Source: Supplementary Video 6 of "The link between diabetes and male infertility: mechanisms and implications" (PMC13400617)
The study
The authors compare men with and without diabetes, and with normal or abnormal semen parameters, measuring hormones, semen quality, sperm apoptosis markers and DNA fragmentation. Semen was collected after 3-5 days of abstinence, kept at 37 °C and examined by WHO guidelines.

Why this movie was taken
It is one of a set of recordings from the microscopic examination of semen, used to illustrate the samples and check how the men were classified. It shows human spermatozoa in grey-scale phase contrast, with no fluorescent marker, recorded with OCTAX EyeWare software. Single panel, 250 frames. The donor's group (diabetic or not, fertile or infertile) is not stated. The first and last frames show different views, so the field may be moved during recording. No clock, frame interval, labels or scale bar are visible in the supplied frames.

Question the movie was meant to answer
What do the sperm in this sample look like, in number, shape and movement, and what else is in the fluid?

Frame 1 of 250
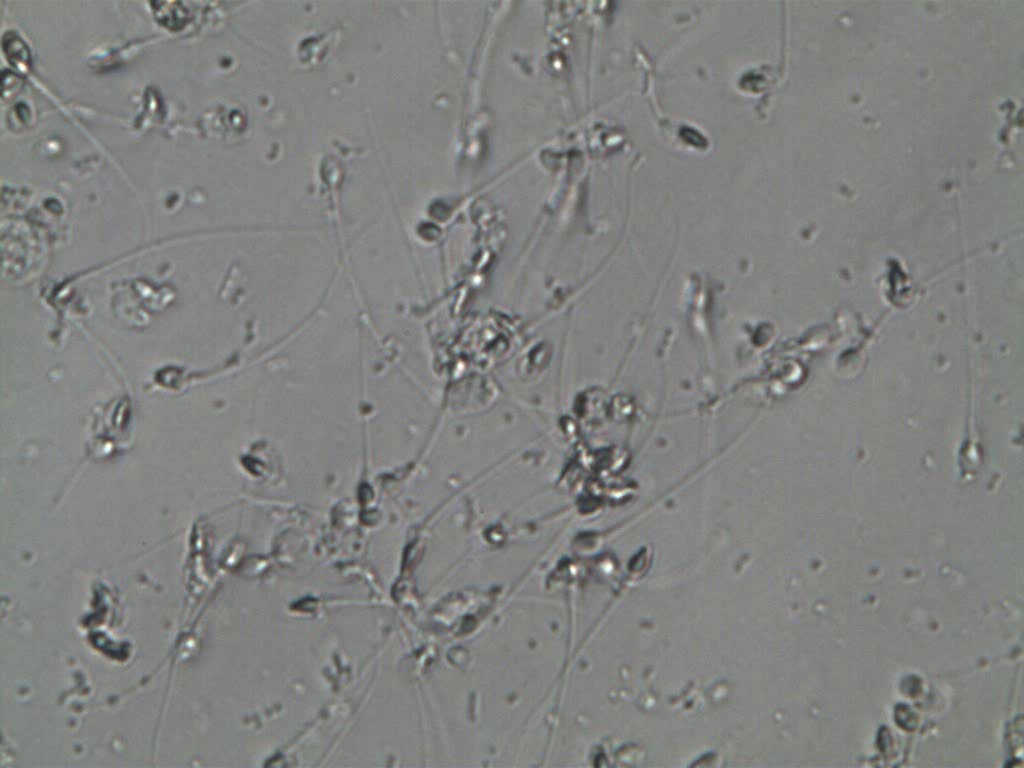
Human spermatozoa lie in seminal fluid here, each a motor carrying a DNA package. The head holds condensed chromatin under the acrosome. The midpiece's mitochondria and glycolysis along the tail supply ATP, and dynein arms slide the axonemal microtubules to bend the flagellum and push the cell forward. The recording probes how many sperm there are, how they are built, whether they swim, and what shares the fluid with them. In other work, diabetes has been linked to oxidative damage to sperm membranes, mitochondria and DNA, but this donor's group is unknown.

Sperm are plentiful, yet many are caught in clumps with amorphous material and cell remnants. Heads and tails both meet this material, which fits nonspecific aggregation better than antibody-driven sperm-to-sperm agglutination. Some cells look well proportioned, with an oval head and long tail; others have narrow or irregular heads, and a few carry swellings at the neck or a tail apparently curled around the head, possibly retained cytoplasm or osmotic damage. A large granular round cell at the left edge could be a leukocyte or immature germ cell, and the scattered particles are probably debris, though bacteria cannot be excluded. Many flagella are sharp along their length, hinting at weak beating, but motility needs later frames.

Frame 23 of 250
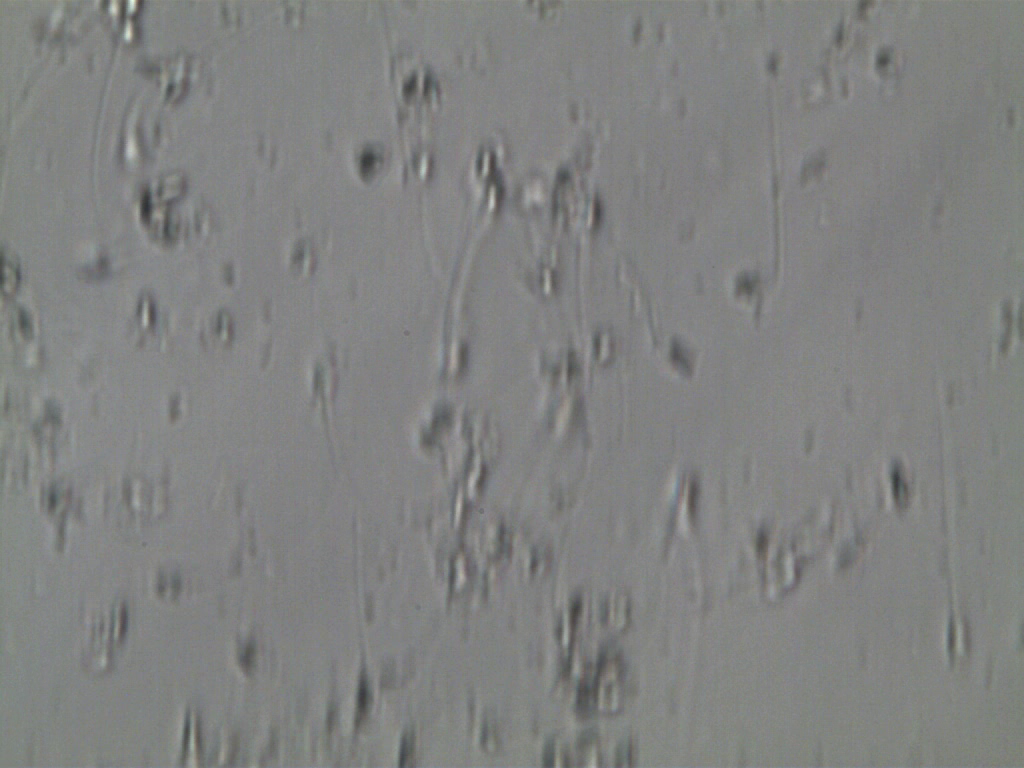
Nearly all the sperm are immotile, but one is beating on the spot. A free cell above and beside the clumps, with an elongated dark head and a swollen neck, rocks its head back and forth through roughly 20 degrees every few frames while its tail base swings with it. Its neighbours keep steady head angles, so flow does not explain this, and dynein-driven bending is the best reading. It gains no ground. Elsewhere flagella keep their curves, in free cells as well as in clumps. Entrapment alone cannot explain that; death, ATP depletion, failed dynein-driven sliding, or a cooled or ageing preparation could, and a vitality test would separate dead sperm from live immotile ones. The frame interval is unknown, and human sperm have been recorded beating near 20 times a second [PMC5680276], so the true beat may be faster than the rocking suggests.

Some particles and heads hold their places, while other sperm creep by up to about a third of a head length, all smoothly. The preparation is therefore partly settled and partly suspended, and no particle swims like a bacterium. By the current frame, sperm, clumps and particles have all shifted the same way together, so the slide was moved and this displacement is not motility.

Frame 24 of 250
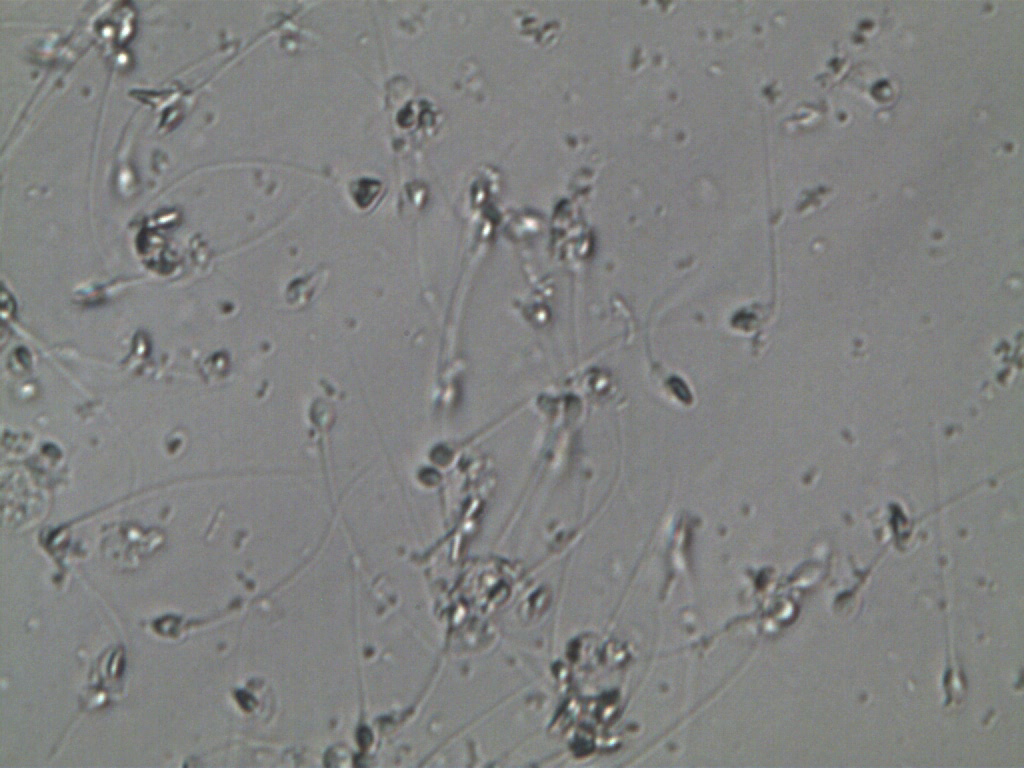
The sperm are still being carried rather than swimming: heads, clumps and loose particles all travel the same way by nearly the same amount, as the slide continues to move. No free cell breaks rank by any visible distance, though the blur of the previous frame hides whether the rocking sperm turned its head. Tails lying across the direction of travel were smeared out a frame ago and are now sharp again, so their return is not renewed beating. One fast slide step cannot separate settled cells from suspended ones, because the slow creep seen earlier is too small to show beside it.

The sharper view supports the mixed morphology noted earlier. One cell has a nearly triangular head, others look oval, and several flagella run into the granular aggregates. Irregular heads probably reflect faulty shaping or chromatin packing during spermiogenesis, but tilt can mimic this, and one frame cannot add to the motility verdict.

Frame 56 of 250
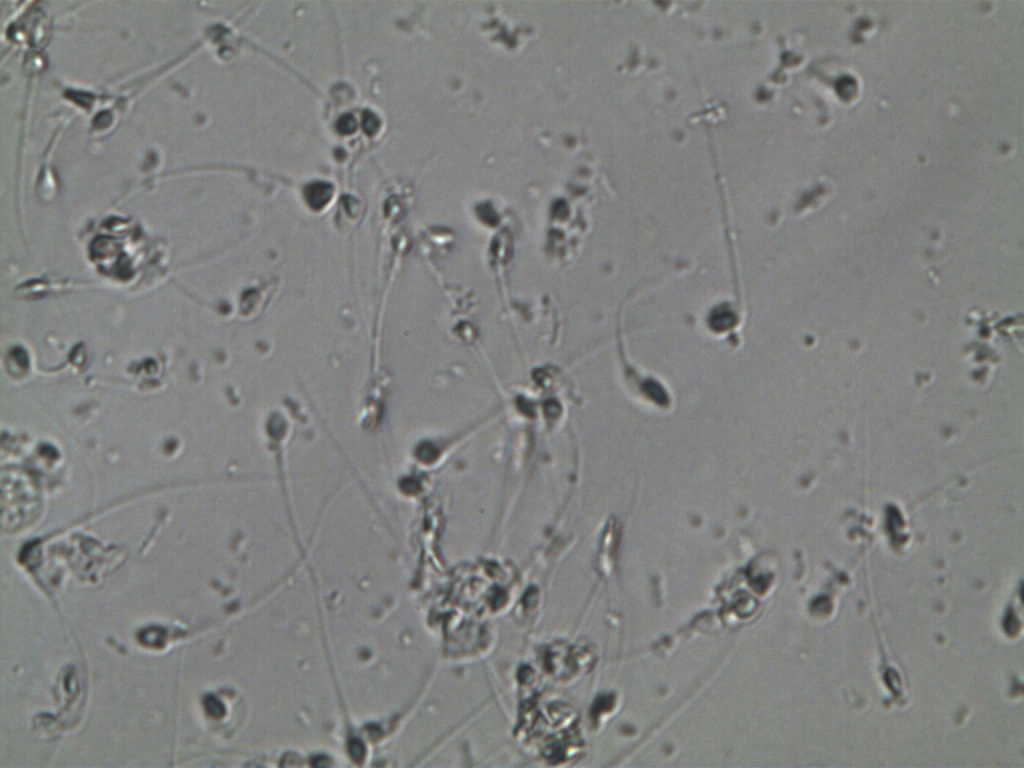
The sperm are mostly being carried by slow fluid flow, while the one active cell keeps beating in place. The movement is essentially in one direction, but the distances differ. The broad triangular head and the cells near it drift steadily, by nearly two head lengths, while the large granular round cell, some small particles and a few sperm hardly move. Many cells are therefore suspended and others are probably stuck to the glass; slower flow near the glass would produce such differences.

One long-tailed sperm supports this. Its head drifts at little more than half the speed of the triangular head while its far tail is swept farther, so the whole cell pivots without bending waves, as expected if the tail reaches into faster fluid. Drag can thus turn a sperm with no dynein-driven beat, so drift must not be scored as motility.

The sperm with the elongated head and swollen neck behaves differently: its head and tail base rock to and fro about once every four frames, which steady drag cannot do. It still drifts tail first with the flow, so its motility is nonprogressive. Its neck swelling may be retained cytoplasm or a thick midpiece.

Refocusing makes heads look darker and reveals others at a new depth. The triangular head keeps its broad taper, favouring a real shape defect, though tilt remains possible.

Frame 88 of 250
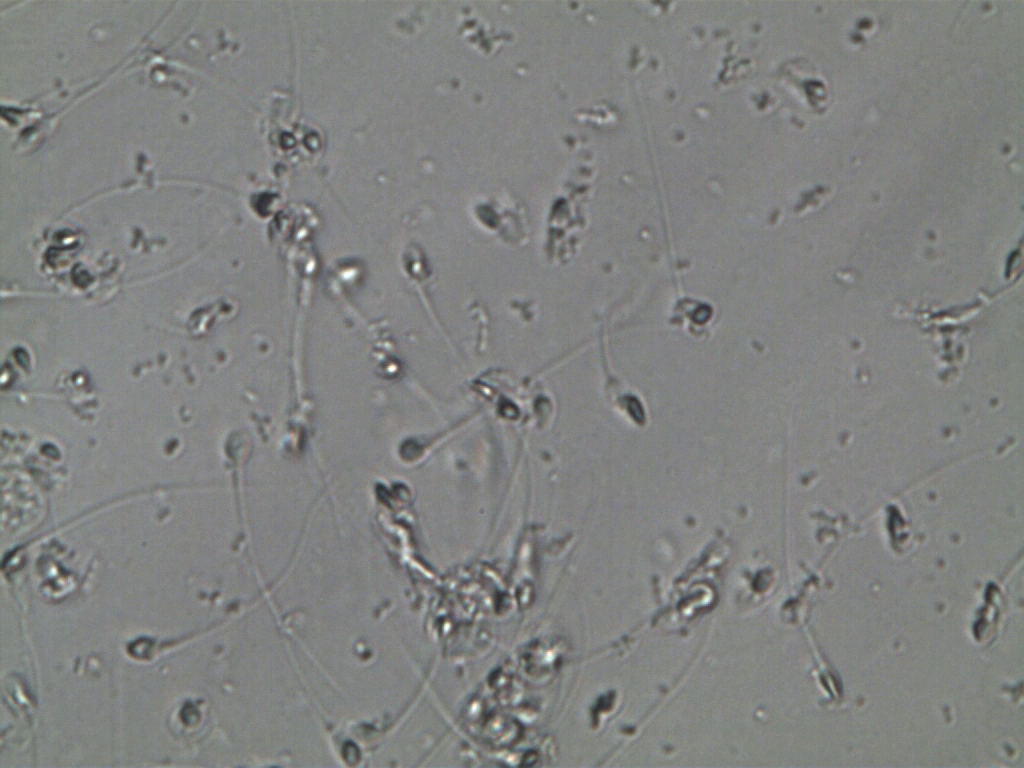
Most sperm are still carried passively by the fluid, and the drift is now sorting suspended cells from anchored ones. The sperm above the central clump moves well away from an irregular head it had seemed to touch, which stays put along with the large granular round cell and several particles. Lower down, an aggregate slides off a head that had looked part of it. Some apparent attachments noted at the start were therefore probably cells overlapping at different depths, so aggregation is real but was somewhat overestimated.

Flow also brings cells together: a long sperm trailing material drifts up against the triangular head, though contact is unproven. The long-tailed sperm keeps pivoting as its head slides slowly along and its far tail is swept much farther, a passive turn in sheared flow.

The sperm with the swollen neck remains the exception. Its head goes on rocking about every four frames, with its tail base swinging in step, so its axoneme is still working, yet it only drifts with the flow, tail leading. No other free flagellum shows a travelling bend. Heads brighten and darken with refocusing, which says nothing about vitality or acrosome state.

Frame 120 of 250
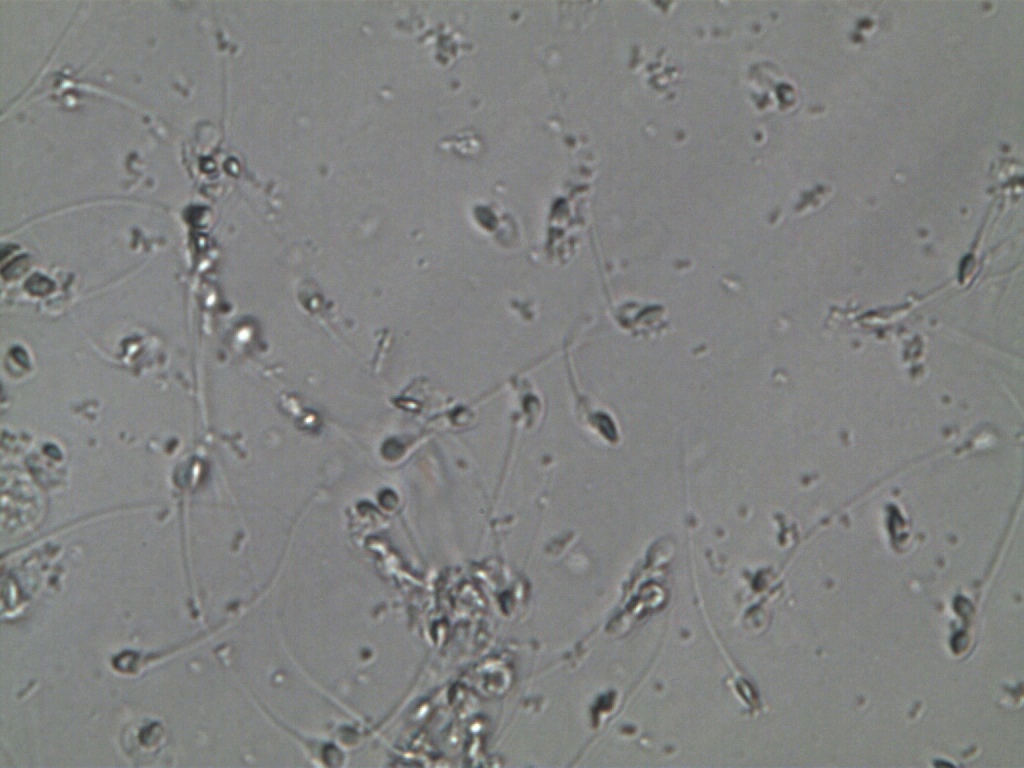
Most sperm remain passive cargo, and the flow is now testing which cells truly stick together. The group at the centre of the field comes apart: one bright, irregular body slides away fastest, the head beside it follows more slowly, and a third head barely moves, so these cells were mostly overlapping at different depths. The long sperm that met the triangular head keeps overtaking it and slides into line beneath it, which weakens the case for binding. Its lower end meanwhile comes to overlap a slower oval head, another apparent contact made by drift.

Some adhesion does hold. The paired heads just above the triangular head travel with their granular material as one unit, probably joined by mucus or cell remnants.

Nearly all free heads follow smooth paths with no side-to-side swing, and their tails show no travelling bends. The sperm with the swollen neck, near the group that came apart, still rocks its head through roughly 20 degrees about every four frames and bends at the tail base, which is what dynein-driven beating without forward progress looks like. The granular round cell stays anchored.

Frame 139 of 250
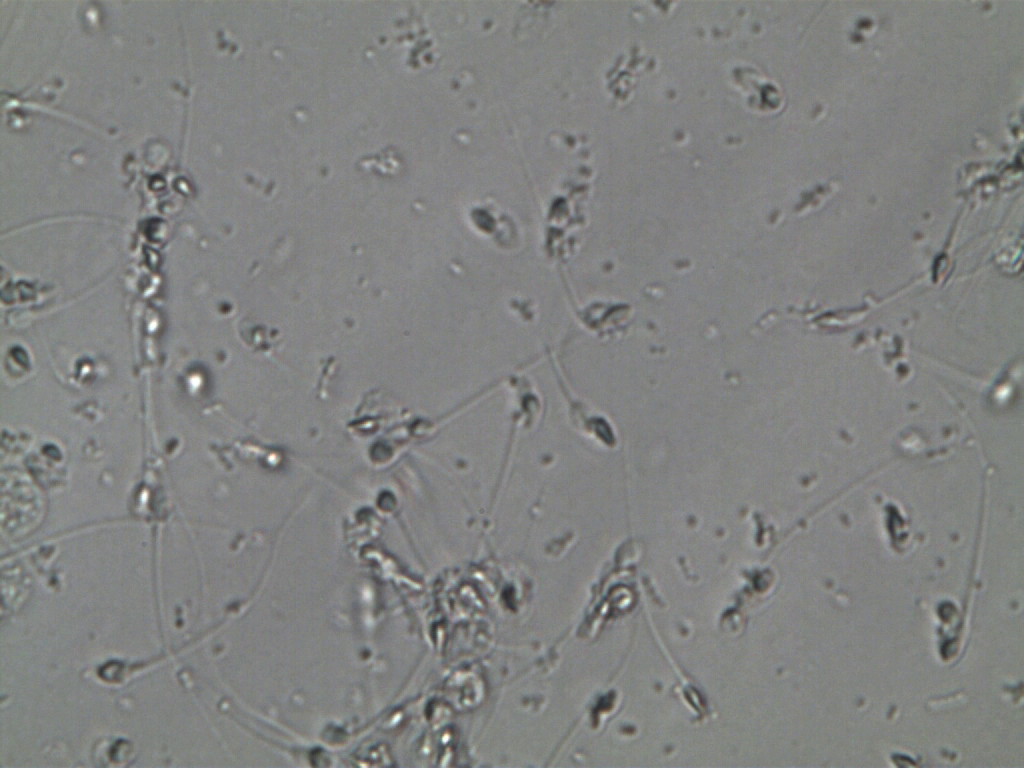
Most sperm remain passive cargo, and the flow is still rearranging which of them seem to touch. The narrow bright head and its neighbour, swept out of the group that came apart, slide along the tail of another slow sperm and end beside its round head. The nearly stationary third head they left is still well behind them, so this is a new overlap made by transport, not the old group reforming, and it gives no evidence of binding. The column containing the triangular head moves off one settled particle, and its lower tail passes across another without catching, which implies that these cells travel above the glass at a separate depth.

Drifting cells do not share one heading: those beside the column run more obliquely than those across the field, probably because flow differs with place and depth. Near the right edge, another sperm's far tail appears to sweep farther than its slower head, again as faster fluid away from the glass would do. The granular round cell and the paired heads above the central clump stay anchored, while the clump's lower part slides slowly, so the clump is not held as one rigid mass.

The sperm with the swollen neck keeps rocking its head, and its tail base bends sharply and then straightens within a few frames. It is still the only cell here with a clear beat, and it still makes no headway.

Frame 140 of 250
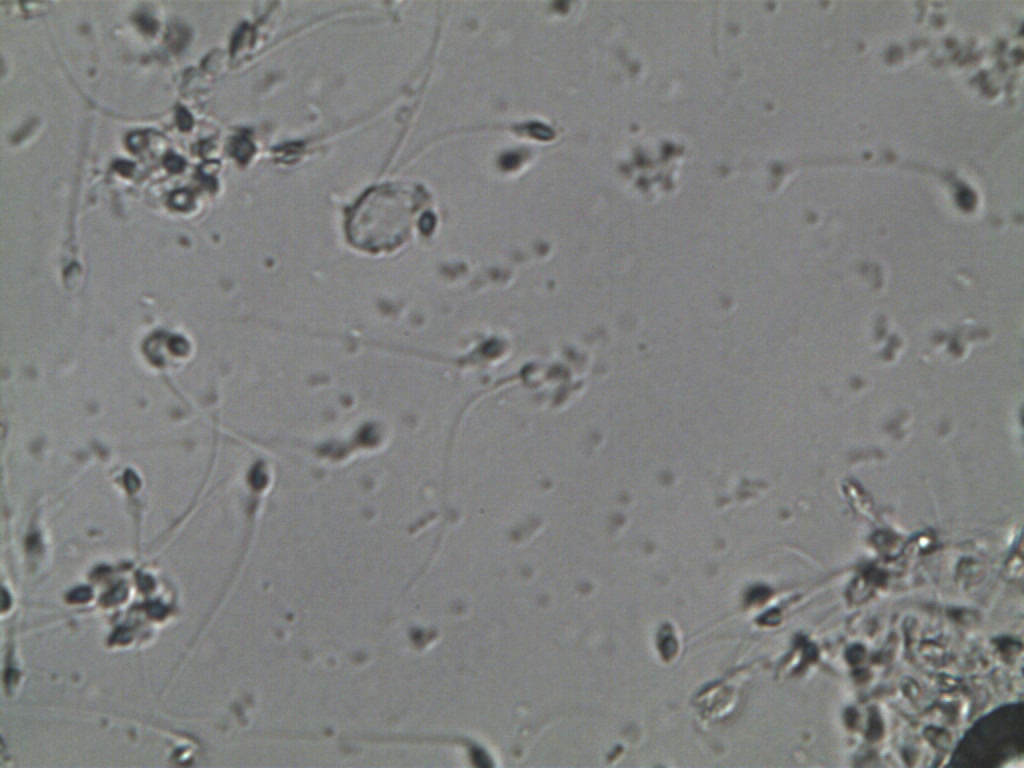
The recording jumps to a new field in a single frame, so no cell can be followed across it and the change says nothing about motility. It does show that aggregation is widespread, since another large mass of heads, tails and granular material fills the lower right corner, beside a dark rounded edge that is probably an air bubble.

Two compact clusters at left are new. Each holds roughly eight or more dark bodies, many about the size of sperm heads, with few tails clearly traced to them. Head-to-head agglutination is therefore possible, so the earlier preference for nonspecific aggregation may not cover the whole sample; degenerating germ cells could look similar.

A large pale cell with a granular rim has a sperm head against its edge. It could be a macrophage, a swollen germ cell or an epithelial cell, and contact alone does not show phagocytosis. Another sperm has a curved body beside its head, probably a coiled tail or retained cytoplasm.

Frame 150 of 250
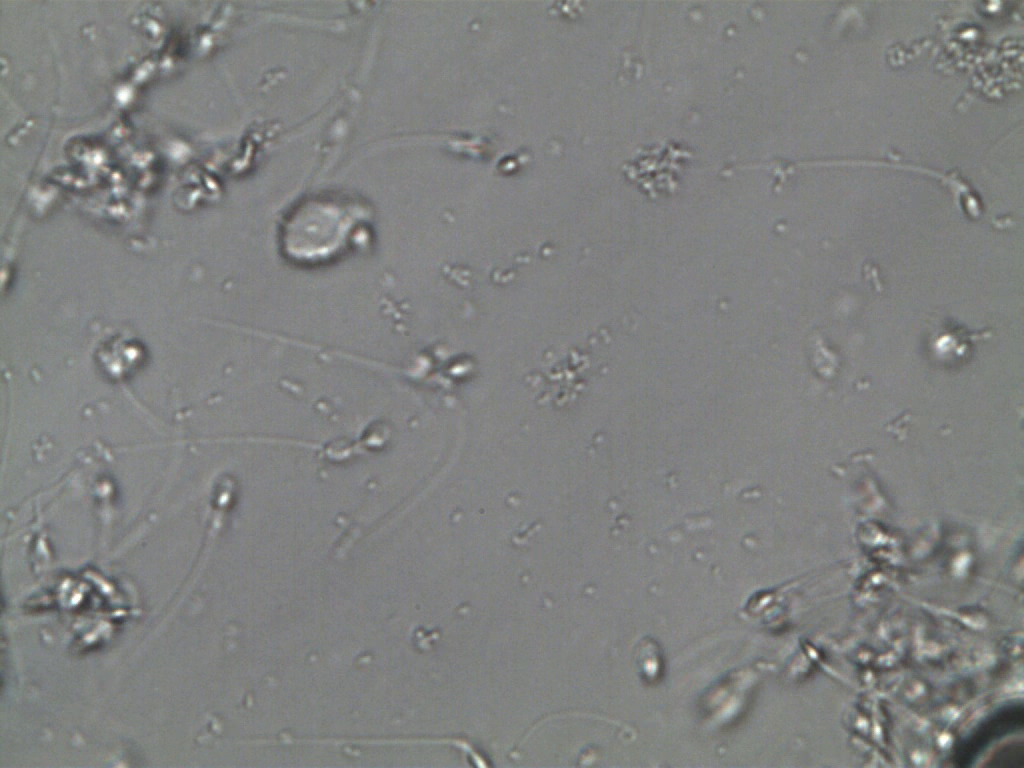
One sperm in this field appears to beat its flagellum, with a much larger bend than the rocking cell of the first field. Its head leaves the settled granular patch, turns and comes alongside a slower head, while its tail goes from an S-shape to nearly straight, curves again below the neck and then bows the opposite way. Steady flow poorly explains this reversal, especially as neighbouring tails keep their curves, so dynein-driven bending is likely. This cell's net travel is mostly with the drift, so progressive swimming is unproven.

Most other sperm drift passively. Another head crosses over a stationary one, and bodies at the edge of the upper cluster separate, so that cluster is partly overlap and head-to-head agglutination is less certain. By contrast, the large round cell and the sperm head at its rim travel together, favouring adhesion without showing engulfment.

Refocusing sharpens particles that stay still, probably on the glass. One equally still sperm has a second swelling behind its head, possibly retained cytoplasm.

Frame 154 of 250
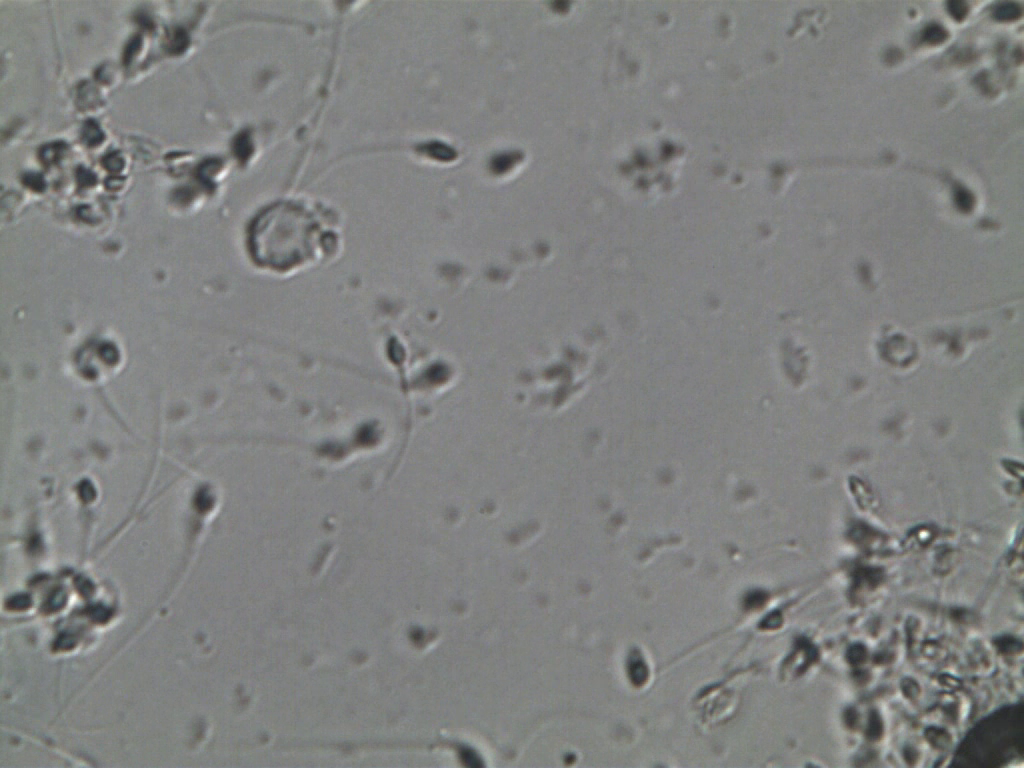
The one apparently active sperm in this field is still bending its flagellum. Its bowed tail shortens its curve and then lies almost straight below the neck, while its head slips past the slower neighbour it had met and turns toward the large round cell. The shape change again suggests dynein-driven bending, but its displacement is close to that of drifting cells, so progression remains unproven. Nearby flagella largely keep their shapes.

With focus now nearer the suspended cells, the compact clusters resolve into separate dark, head-sized bodies. They move along with little rearrangement, and a fibrous strand links the upper cluster to neighbouring heads. That makes real adhesion more likely, through mucus, entangled tails or head-to-head agglutination.

The round cell shows a scalloped, granular rim. The body beside it looks small, with no tail traced to it, so my earlier identification as a sperm head is uncertain; it could be a bleb. Another sperm's head sits within a rounded envelope, probably retained cytoplasm or a coiled tail portion.

